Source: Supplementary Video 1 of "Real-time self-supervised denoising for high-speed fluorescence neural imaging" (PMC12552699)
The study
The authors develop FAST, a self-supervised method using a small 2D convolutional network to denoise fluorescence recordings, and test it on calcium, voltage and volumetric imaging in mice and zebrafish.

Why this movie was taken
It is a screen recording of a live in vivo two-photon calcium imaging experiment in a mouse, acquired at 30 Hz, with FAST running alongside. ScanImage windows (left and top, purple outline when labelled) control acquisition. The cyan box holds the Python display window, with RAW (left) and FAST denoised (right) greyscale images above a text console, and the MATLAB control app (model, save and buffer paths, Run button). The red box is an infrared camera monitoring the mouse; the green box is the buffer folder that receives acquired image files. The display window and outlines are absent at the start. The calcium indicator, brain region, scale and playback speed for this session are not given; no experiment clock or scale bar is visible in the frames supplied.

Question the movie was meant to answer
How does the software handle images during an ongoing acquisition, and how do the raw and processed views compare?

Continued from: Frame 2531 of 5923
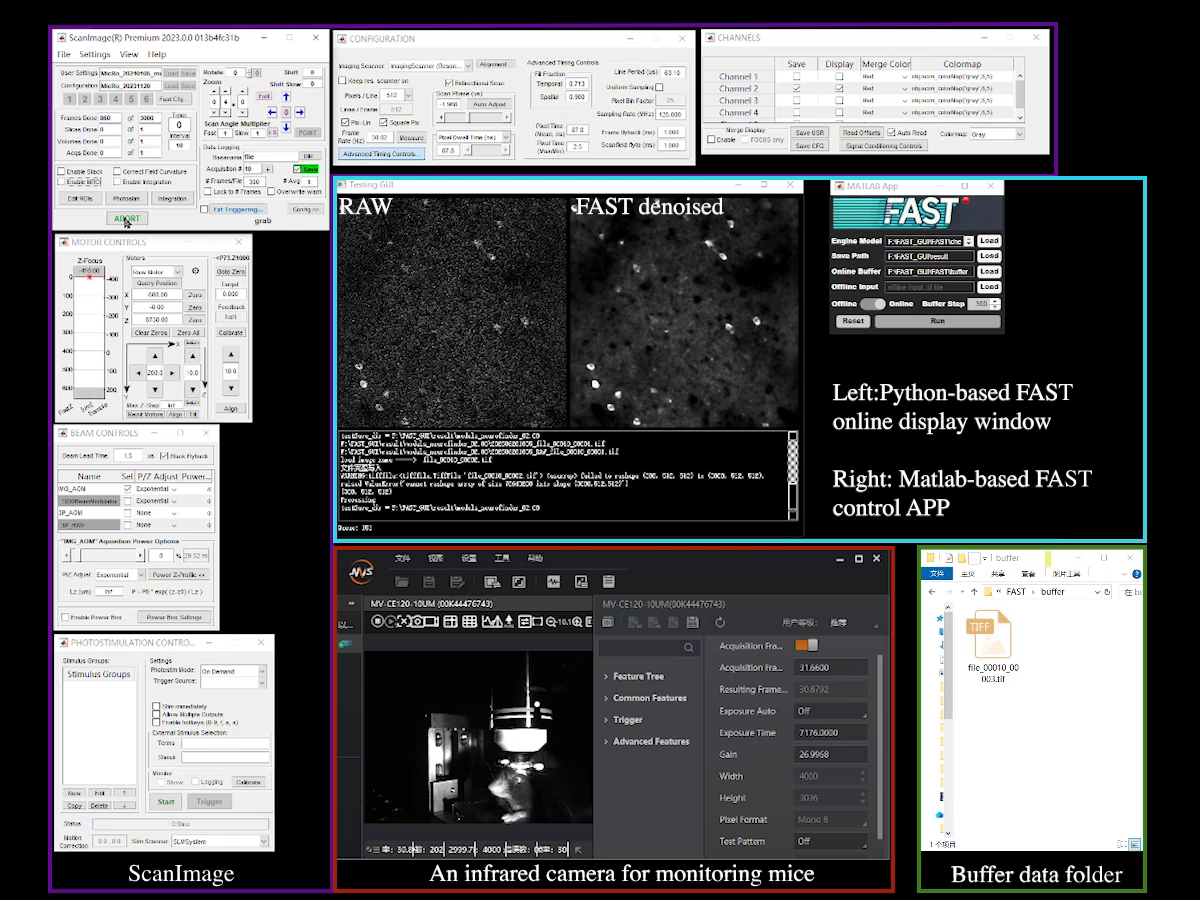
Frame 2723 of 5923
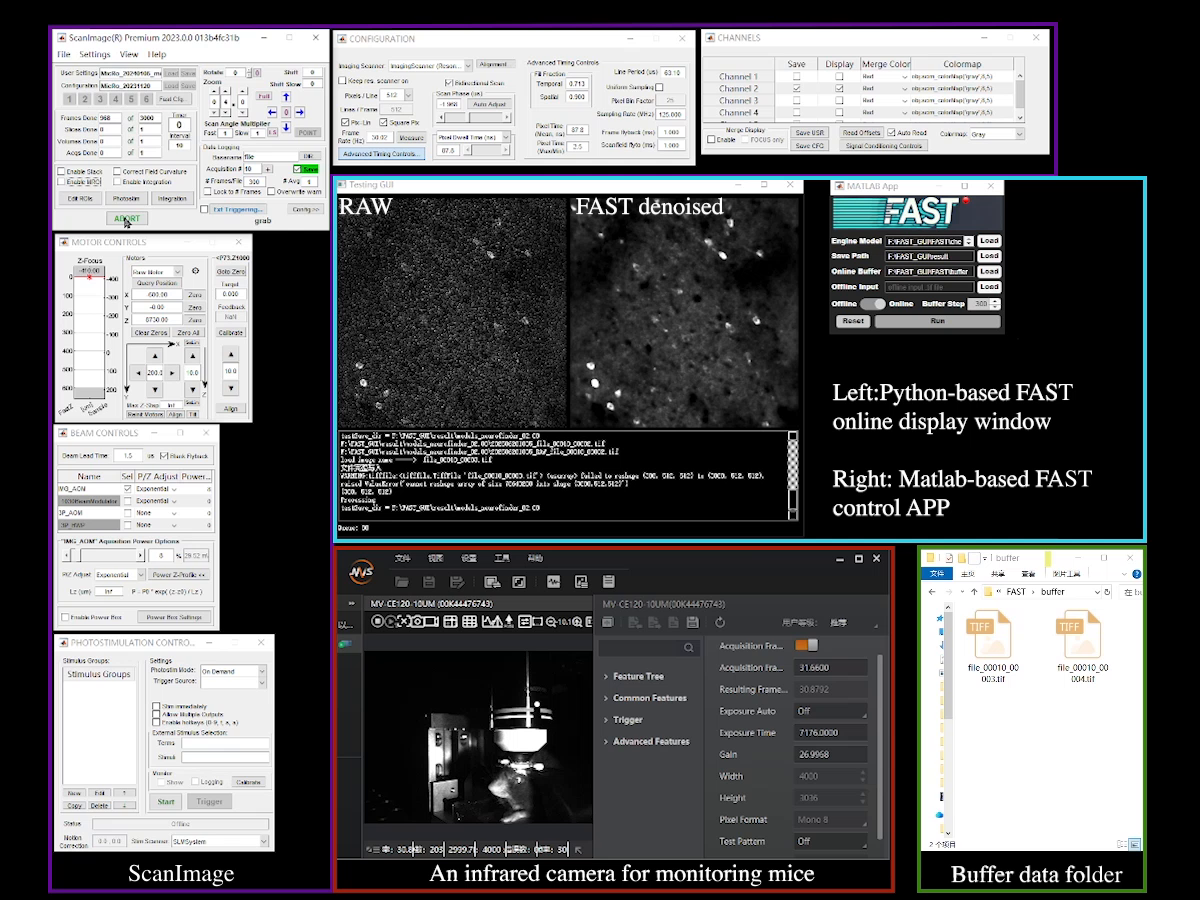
The neuron just inside the right-edge cell loses calcium for a time and begins to regain it. Its RAW signal falls to about half by the latter part of the interval, with a small soma touching it fading alongside, and then climbs back close to its starting level by the end. Its right-edge neighbour first brightens and then settles, still bright in the same place. A focus change would be unlikely to spare such a near neighbour, so spiking in the fading cell probably slowed, letting pumps and exchangers clear calcium as the indicator unbound it, and then resumed.

The lower pair stays loaded and one of its cells rises further. In the top group the irregular neuron keeps sinking slowly and another soma dips late, while the one beside the irregular cell stays bright. A soma further right, next to the vessel shadow, turns on early and holds.

The neuropil changes little: its averaged RAW signal stays within about 2%, so the slight late brightening of the denoised mesh is no evidence for a shared calcium rise.

The second block finishes and the queue drains from a peak near 175 to about 98 before the third starts processing. If entries are frames, these events occurred about 15–17 s earlier. A fourth file opens as acquisition passes 900 frames.

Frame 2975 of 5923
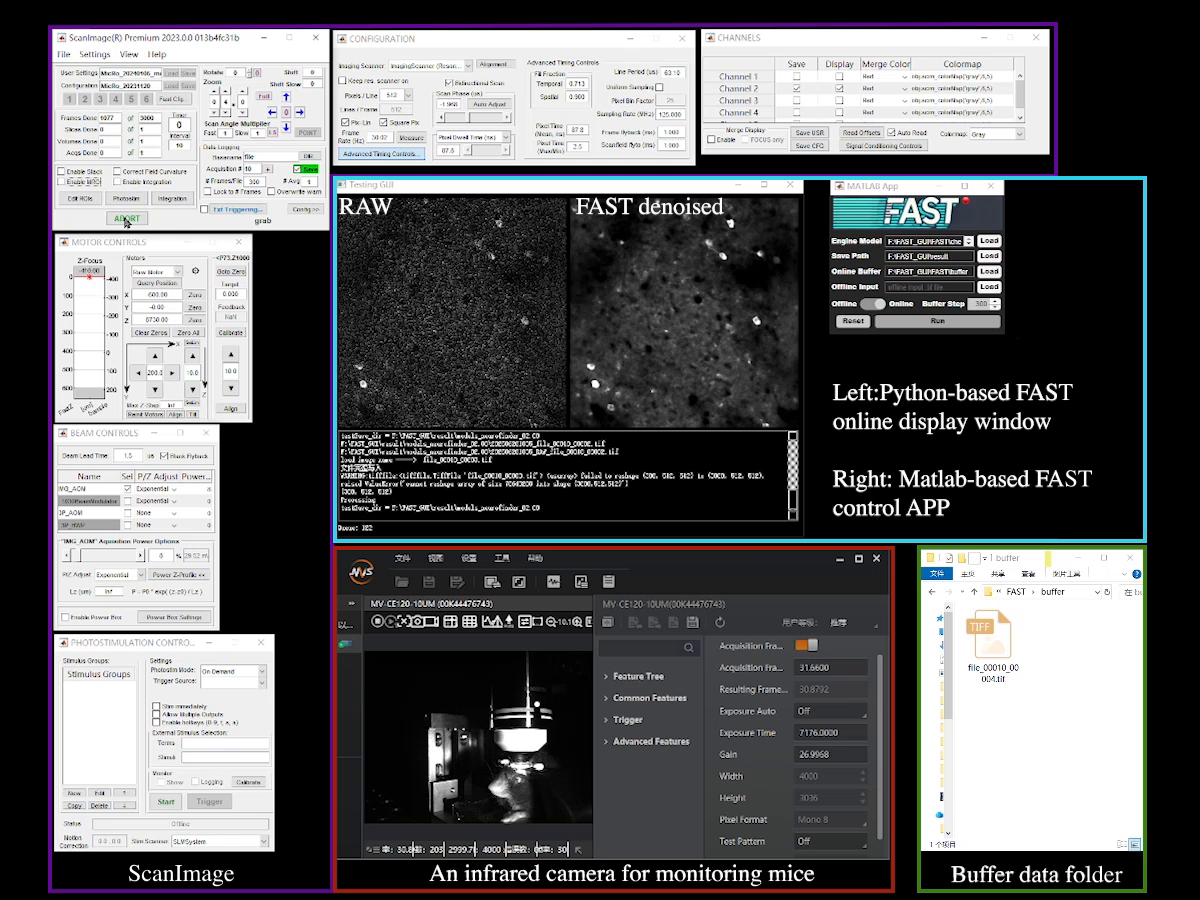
Calcium shifts between somata while the neuropil shows a small but real rise. A soma near the top right doubles its signal and the right-edge neuron dips, then ends brighter. Two somata near the lower pair lose half or more of theirs, and the neuron inside the right-edge cell sinks again before starting to recover. The lower pair itself stays bright. None of these cells shifts sideways by a noticeable part of a soma's width, so spiking and clearance in separate cells explain the changes best.

Across much of the field the mesh of axons and dendrites brightens to a peak a little after mid-interval and then eases. Averaged RAW over the same tissue rises about 6%, which fits modest shared input to many small processes. The denoised view shows a rise of about 20%, so most of what the eye sees there comes from the panel being scaled to its brightest cells. Slight axial motion could also contribute.

ScanImage advances from about 968 to 1077. The queue first drains to about 52, then climbs to about 180 as the third block is denoised. If entries are frames, this activity is about 16–18 s old and is being replayed at roughly 0.8 of acquisition speed.

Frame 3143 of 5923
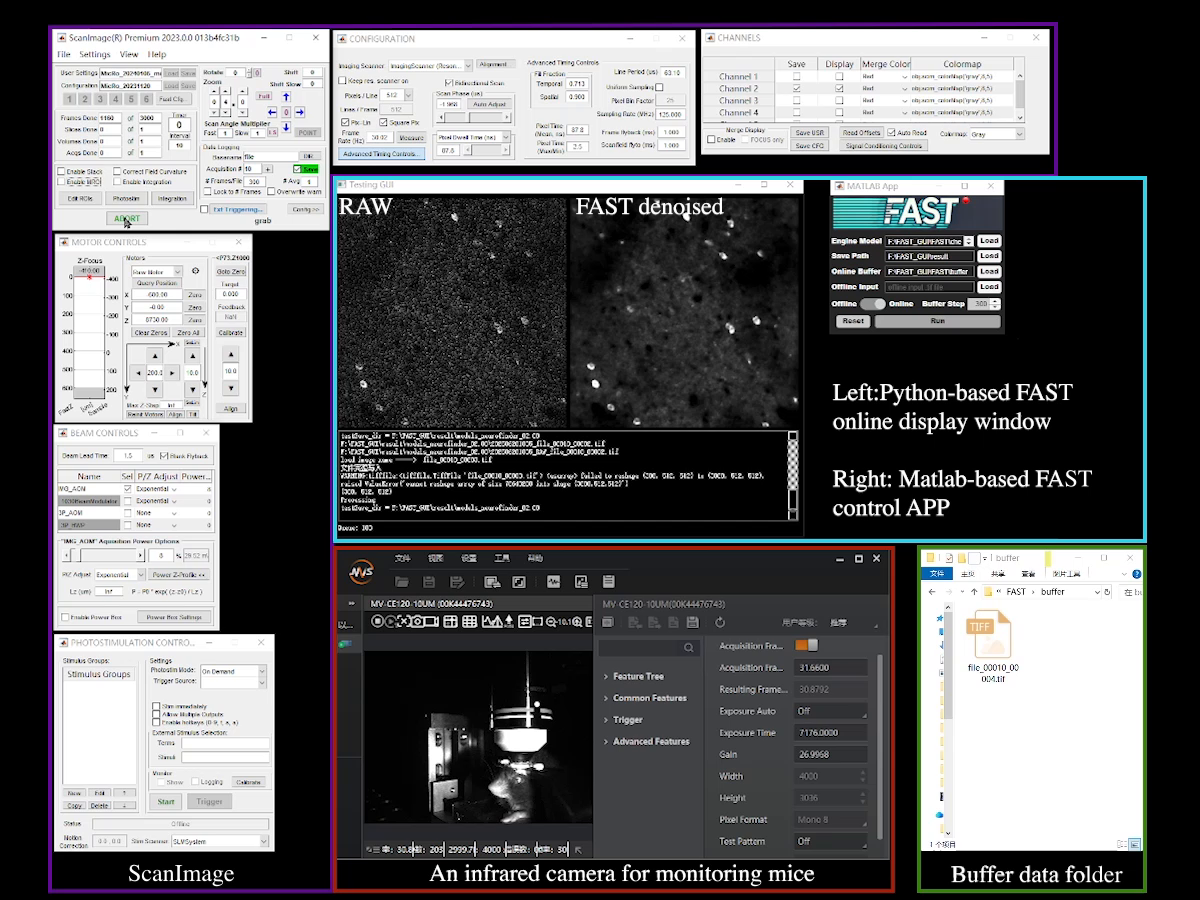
Two touching neurons just inside the right-edge cell take on calcium one after the other. The upper one is suddenly bright at the join between the second and third blocks, where about 2 s of activity is probably not shown, so its onset was missed. The smaller one against its lower side then climbs about fourfold over the next 1–2 s of recorded time, in RAW as well as FAST, and ends the brighter of the two. The upper cell's return at the same place suggests renewed spiking, not damage or lost indicator.

A soma at the top margin also lights, while one to its right fades to about half. The upper cell of the lower pair weakens late, its steady partner does not. Activity has probably passed between neurons without the focus shifting.

The neuropil falls back early and stays low. Its averaged RAW signal drops about 8%, which fits axons and dendrites clearing calcium together after the earlier modest rise. The larger fall in the denoised view mostly follows rescaling as somata brighten.

ScanImage advances from 1077 to about 1160, and the queue peaks near 207, then eases. With the third block ending at frame 900, the displayed activity is at least about 9 s old.

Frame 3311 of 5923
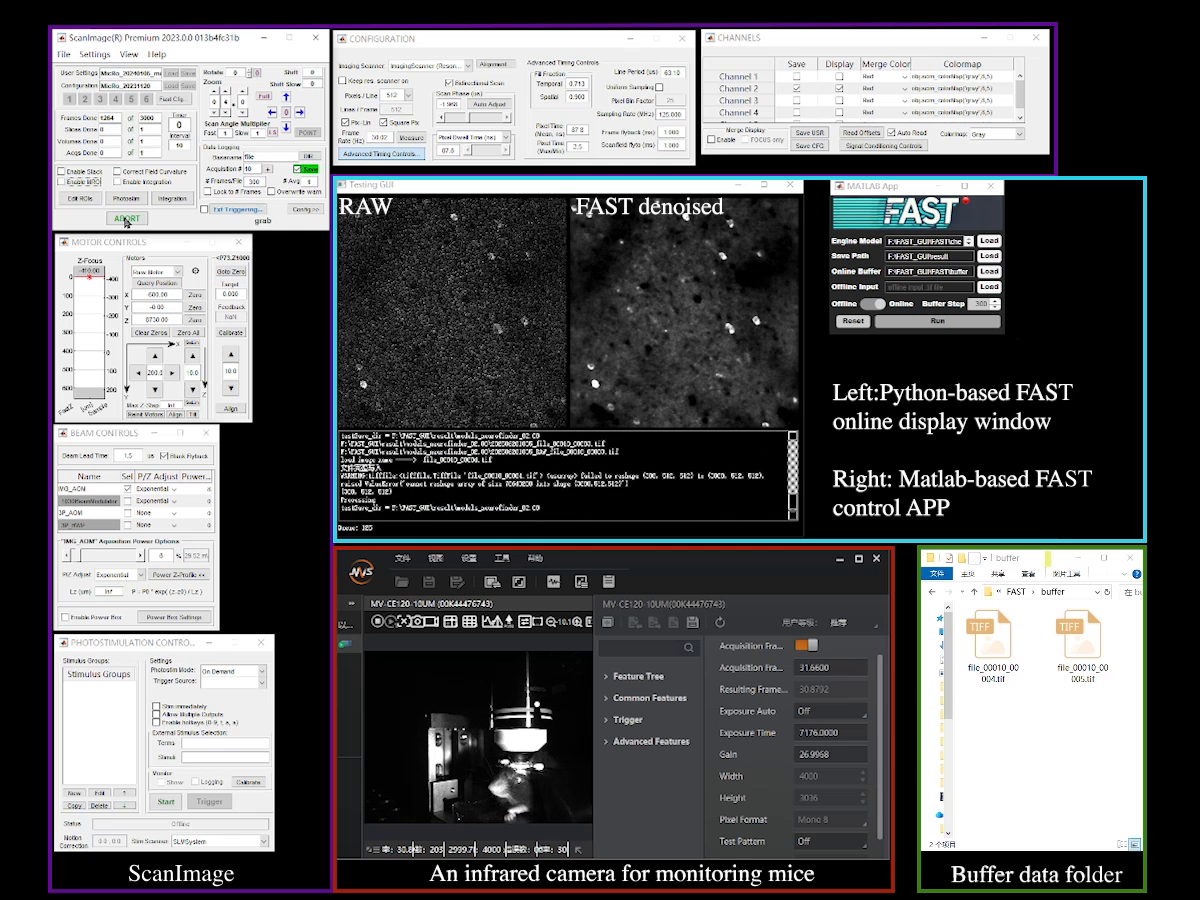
Several long-bright neurons lose calcium together in this interval. The upper soma of the lower bright pair holds until about mid-interval, then fades in both RAW and FAST while its neighbour stays bright. A soma below the pair, and two near the top of the field, also decline. Their spiking has probably slowed, allowing pumps and exchangers to clear calcium. This weakens my suggestion that both lower cells were simply strongly labelled or chronically calcium-loaded. The two touching neurons inside the right-edge cell and the right-edge cell itself remain bright, so a whole-field loss of focus is unlikely, though a small axial shift might contribute.

The neuropil brightens by roughly a fifth in the denoised view, but its averaged RAW signal rises only about 3%. A slight shared calcium rise is possible. Most of the apparent brightening follows the panel's rescaling as the brightest somata dim.

The queue drains from about 183 to 123 as ScanImage reaches 1264, then the fourth block begins processing. If entries are frames, these events are about 16–18 s old, so the forepaw movement that the mouse starts at the very end of the interval cannot explain them.

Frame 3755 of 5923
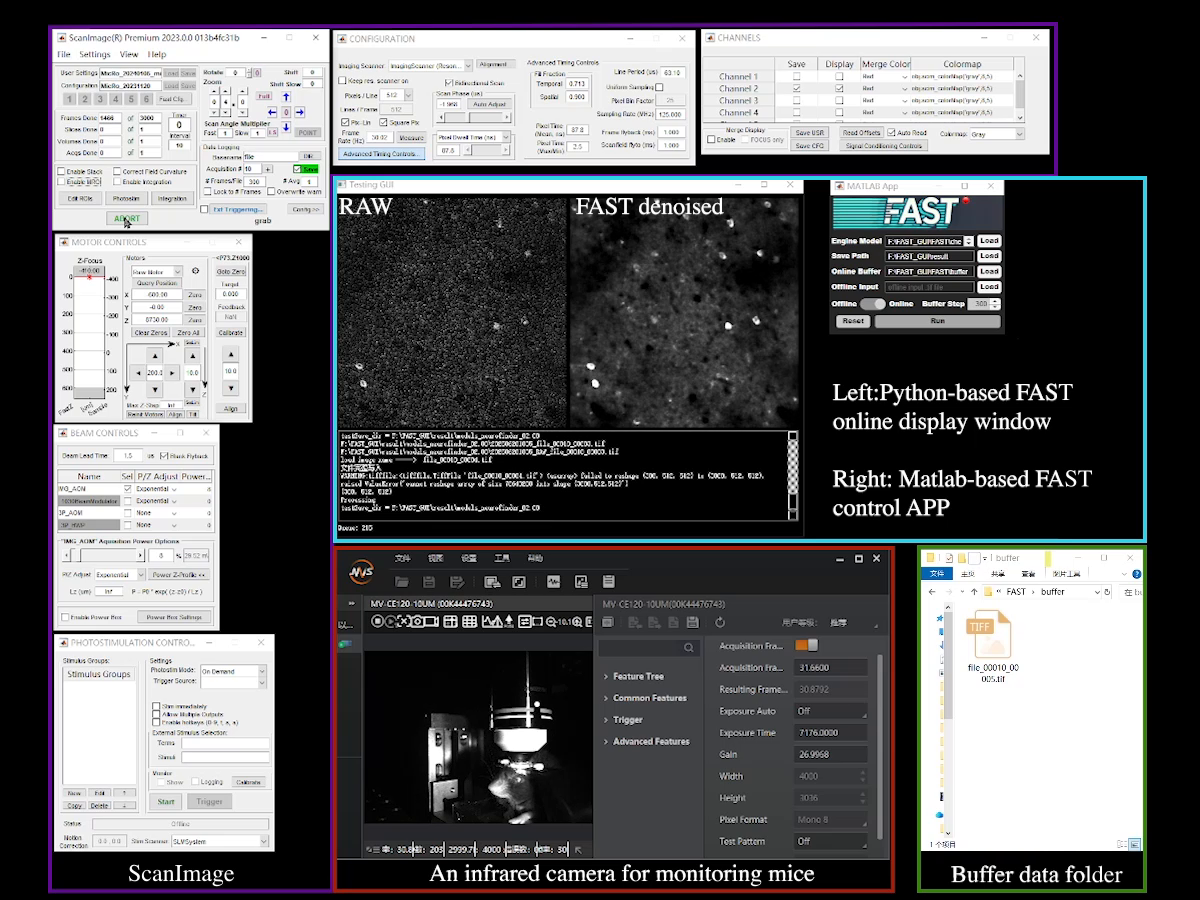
Clusters of neurons pass through separate activity episodes. Soon after the start, a soma left of the field's centre, the irregular neuron near the top and a soma close to the lower pair all rise in RAW. Around mid-interval two somata of the upper-left cluster brighten together, with matching RAW spots. One of them decays gradually, while the other holds until the join between blocks and is dim just after it. Shared input probably drove each burst, followed by calcium clearance. The neuron inside the right-edge cell climbs to more than twice its starting signal and stays bright, so a focus shift is an unlikely cause.

The upper soma of the lower pair stays low for most of the interval, then recovers late and ends bright beside its steady partner. Recovery at the same spot suggests renewed spiking and argues against cell damage. Part of it falls at the block join, where about 2 s of activity is probably not shown. The neuropil's averaged RAW signal is steady to about 1%.

The awake mouse makes a long series of forepaw movements during the first half of the interval, but the display lags. ScanImage advances from 1264 to 1460 while the queue climbs to about 242, then eases to about 215. If entries are frames, replay runs at about three-quarters speed, 16–18 s late.

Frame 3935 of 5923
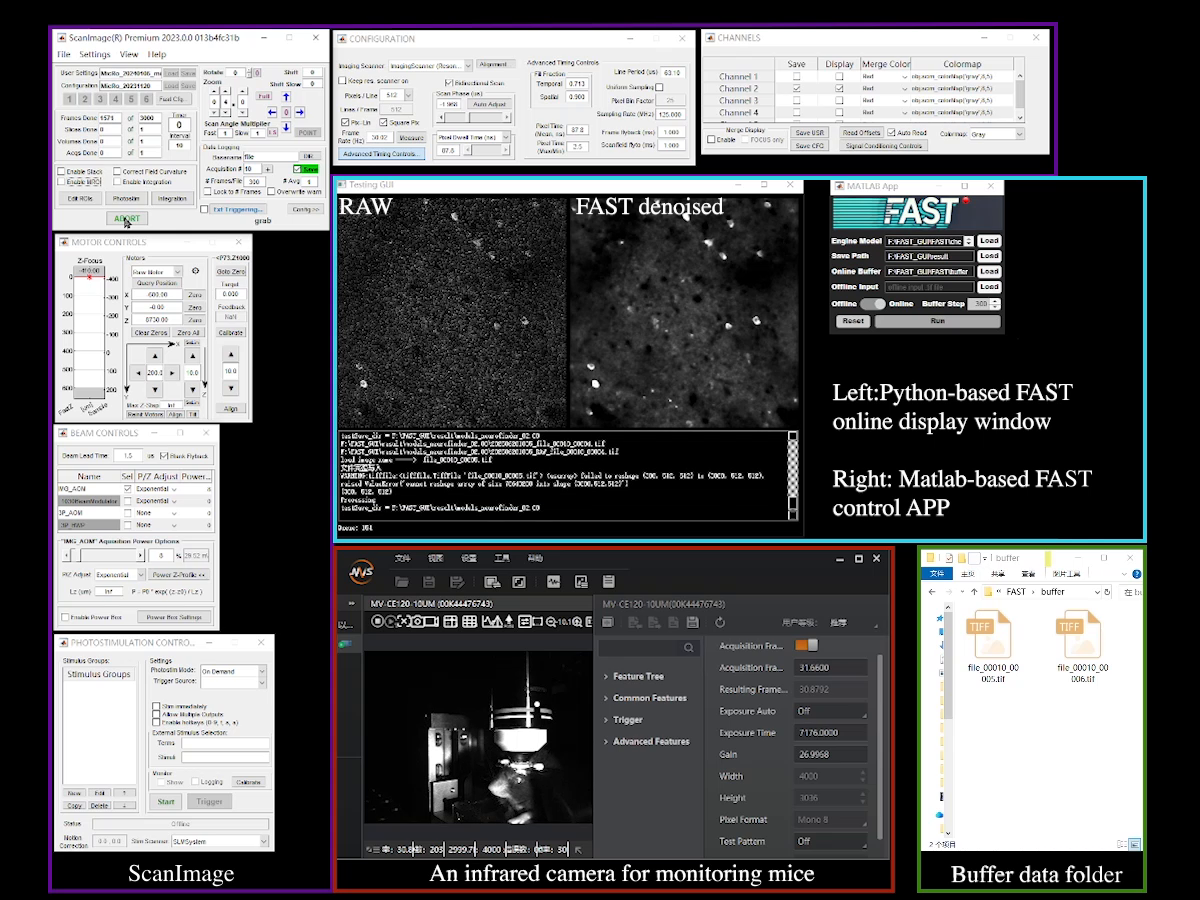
Activity moves again between individual neurons. Early in the interval the neuron just inside the right-edge cell weakens while the right-edge cell stays bright. Around the same time a soma at the top of the field brightens, followed by an irregular one just below it. Both have RAW counterparts and stay bright to the end. Their close timing hints at shared input, and the lower one's ragged outline could include a calcium-filled proximal process. The upper soma of the lower pair dims late beside its steady partner, so its recovery looks like one more activity episode rather than a lasting state.

The cells hold their positions, which again favours separate spiking and calcium clearance over sideways motion. The neuropil eases only slightly, too little to separate from display scaling.

The queue drains from about 215 to 154 while ScanImage advances from 1460 to 1571. If entries are frames, replay is back to just over half speed: these changes spanned about 2 s, some 16–17 s ago, and the fades look slower than they were.

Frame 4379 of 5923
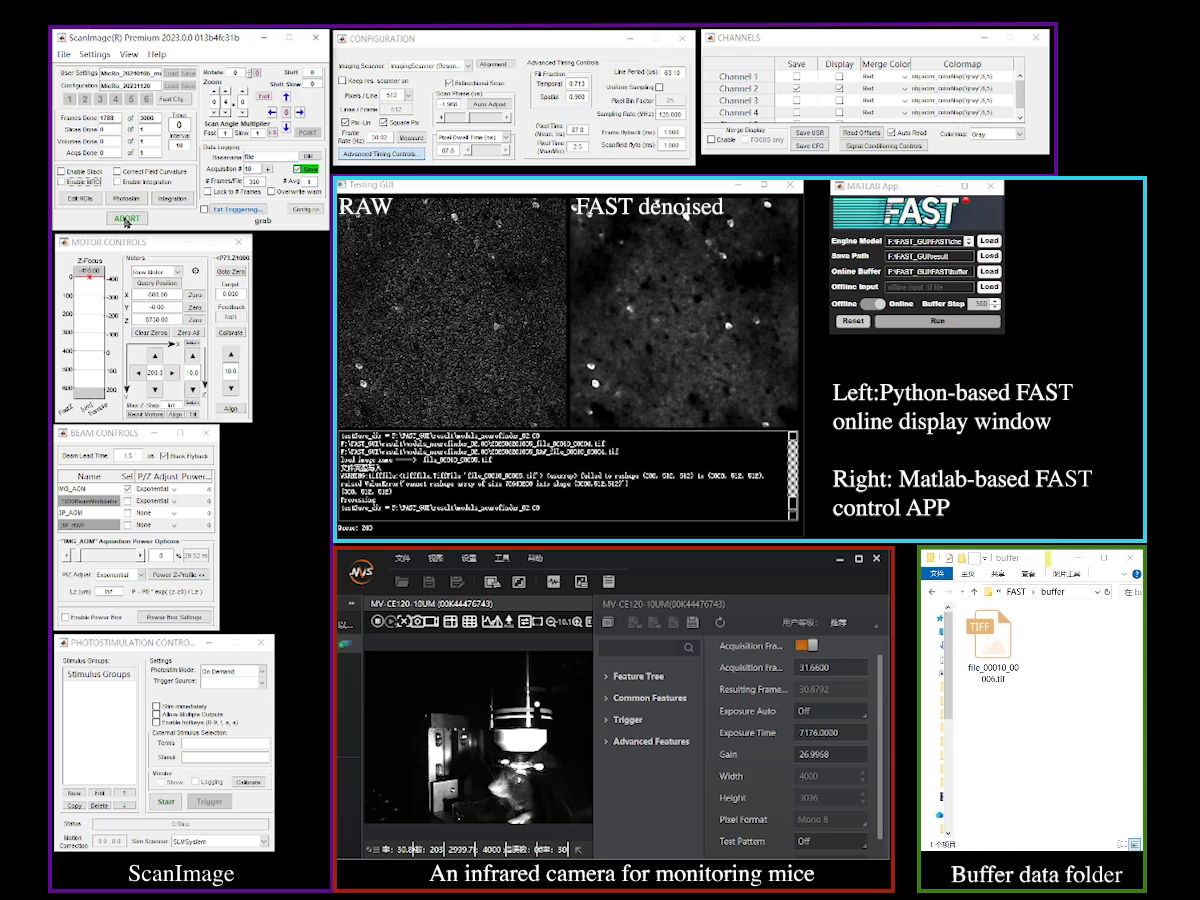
Calcium moves through several neurons in turn. The neuron just inside the right-edge cell regains calcium by mid-interval, nearly doubling in RAW, then slips back while remaining bright. The right-edge cell, bright almost since it first lit up, drops early, partly recovers around mid-interval and ends near the neuropil. Its spiking has probably slowed, so its long plateau now looks more like sustained firing than strong baseline labelling. The upper soma of the lower pair recovers before mid-interval beside its steady partner, a second return that fits repeated activity episodes.

Shorter episodes fill the gaps. A soma left of centre flares early and fades, one near the lower pair rises and falls over a few seconds, a soma near the top right swells around mid-interval, and the irregular top neuron declines slowly. Such opposite changes in fixed neighbours argue against focus drift.

The neuropil does not join in: its averaged RAW signal falls by about 2%, and the denoised mesh is no brighter at the end than at the start.

The queue dips to about 115, then climbs to a peak near 266 while the fifth block is denoised, and ScanImage reaches 1788. If entries are frames, this activity is at least about 18 s old, with display rather than denoising holding it back.

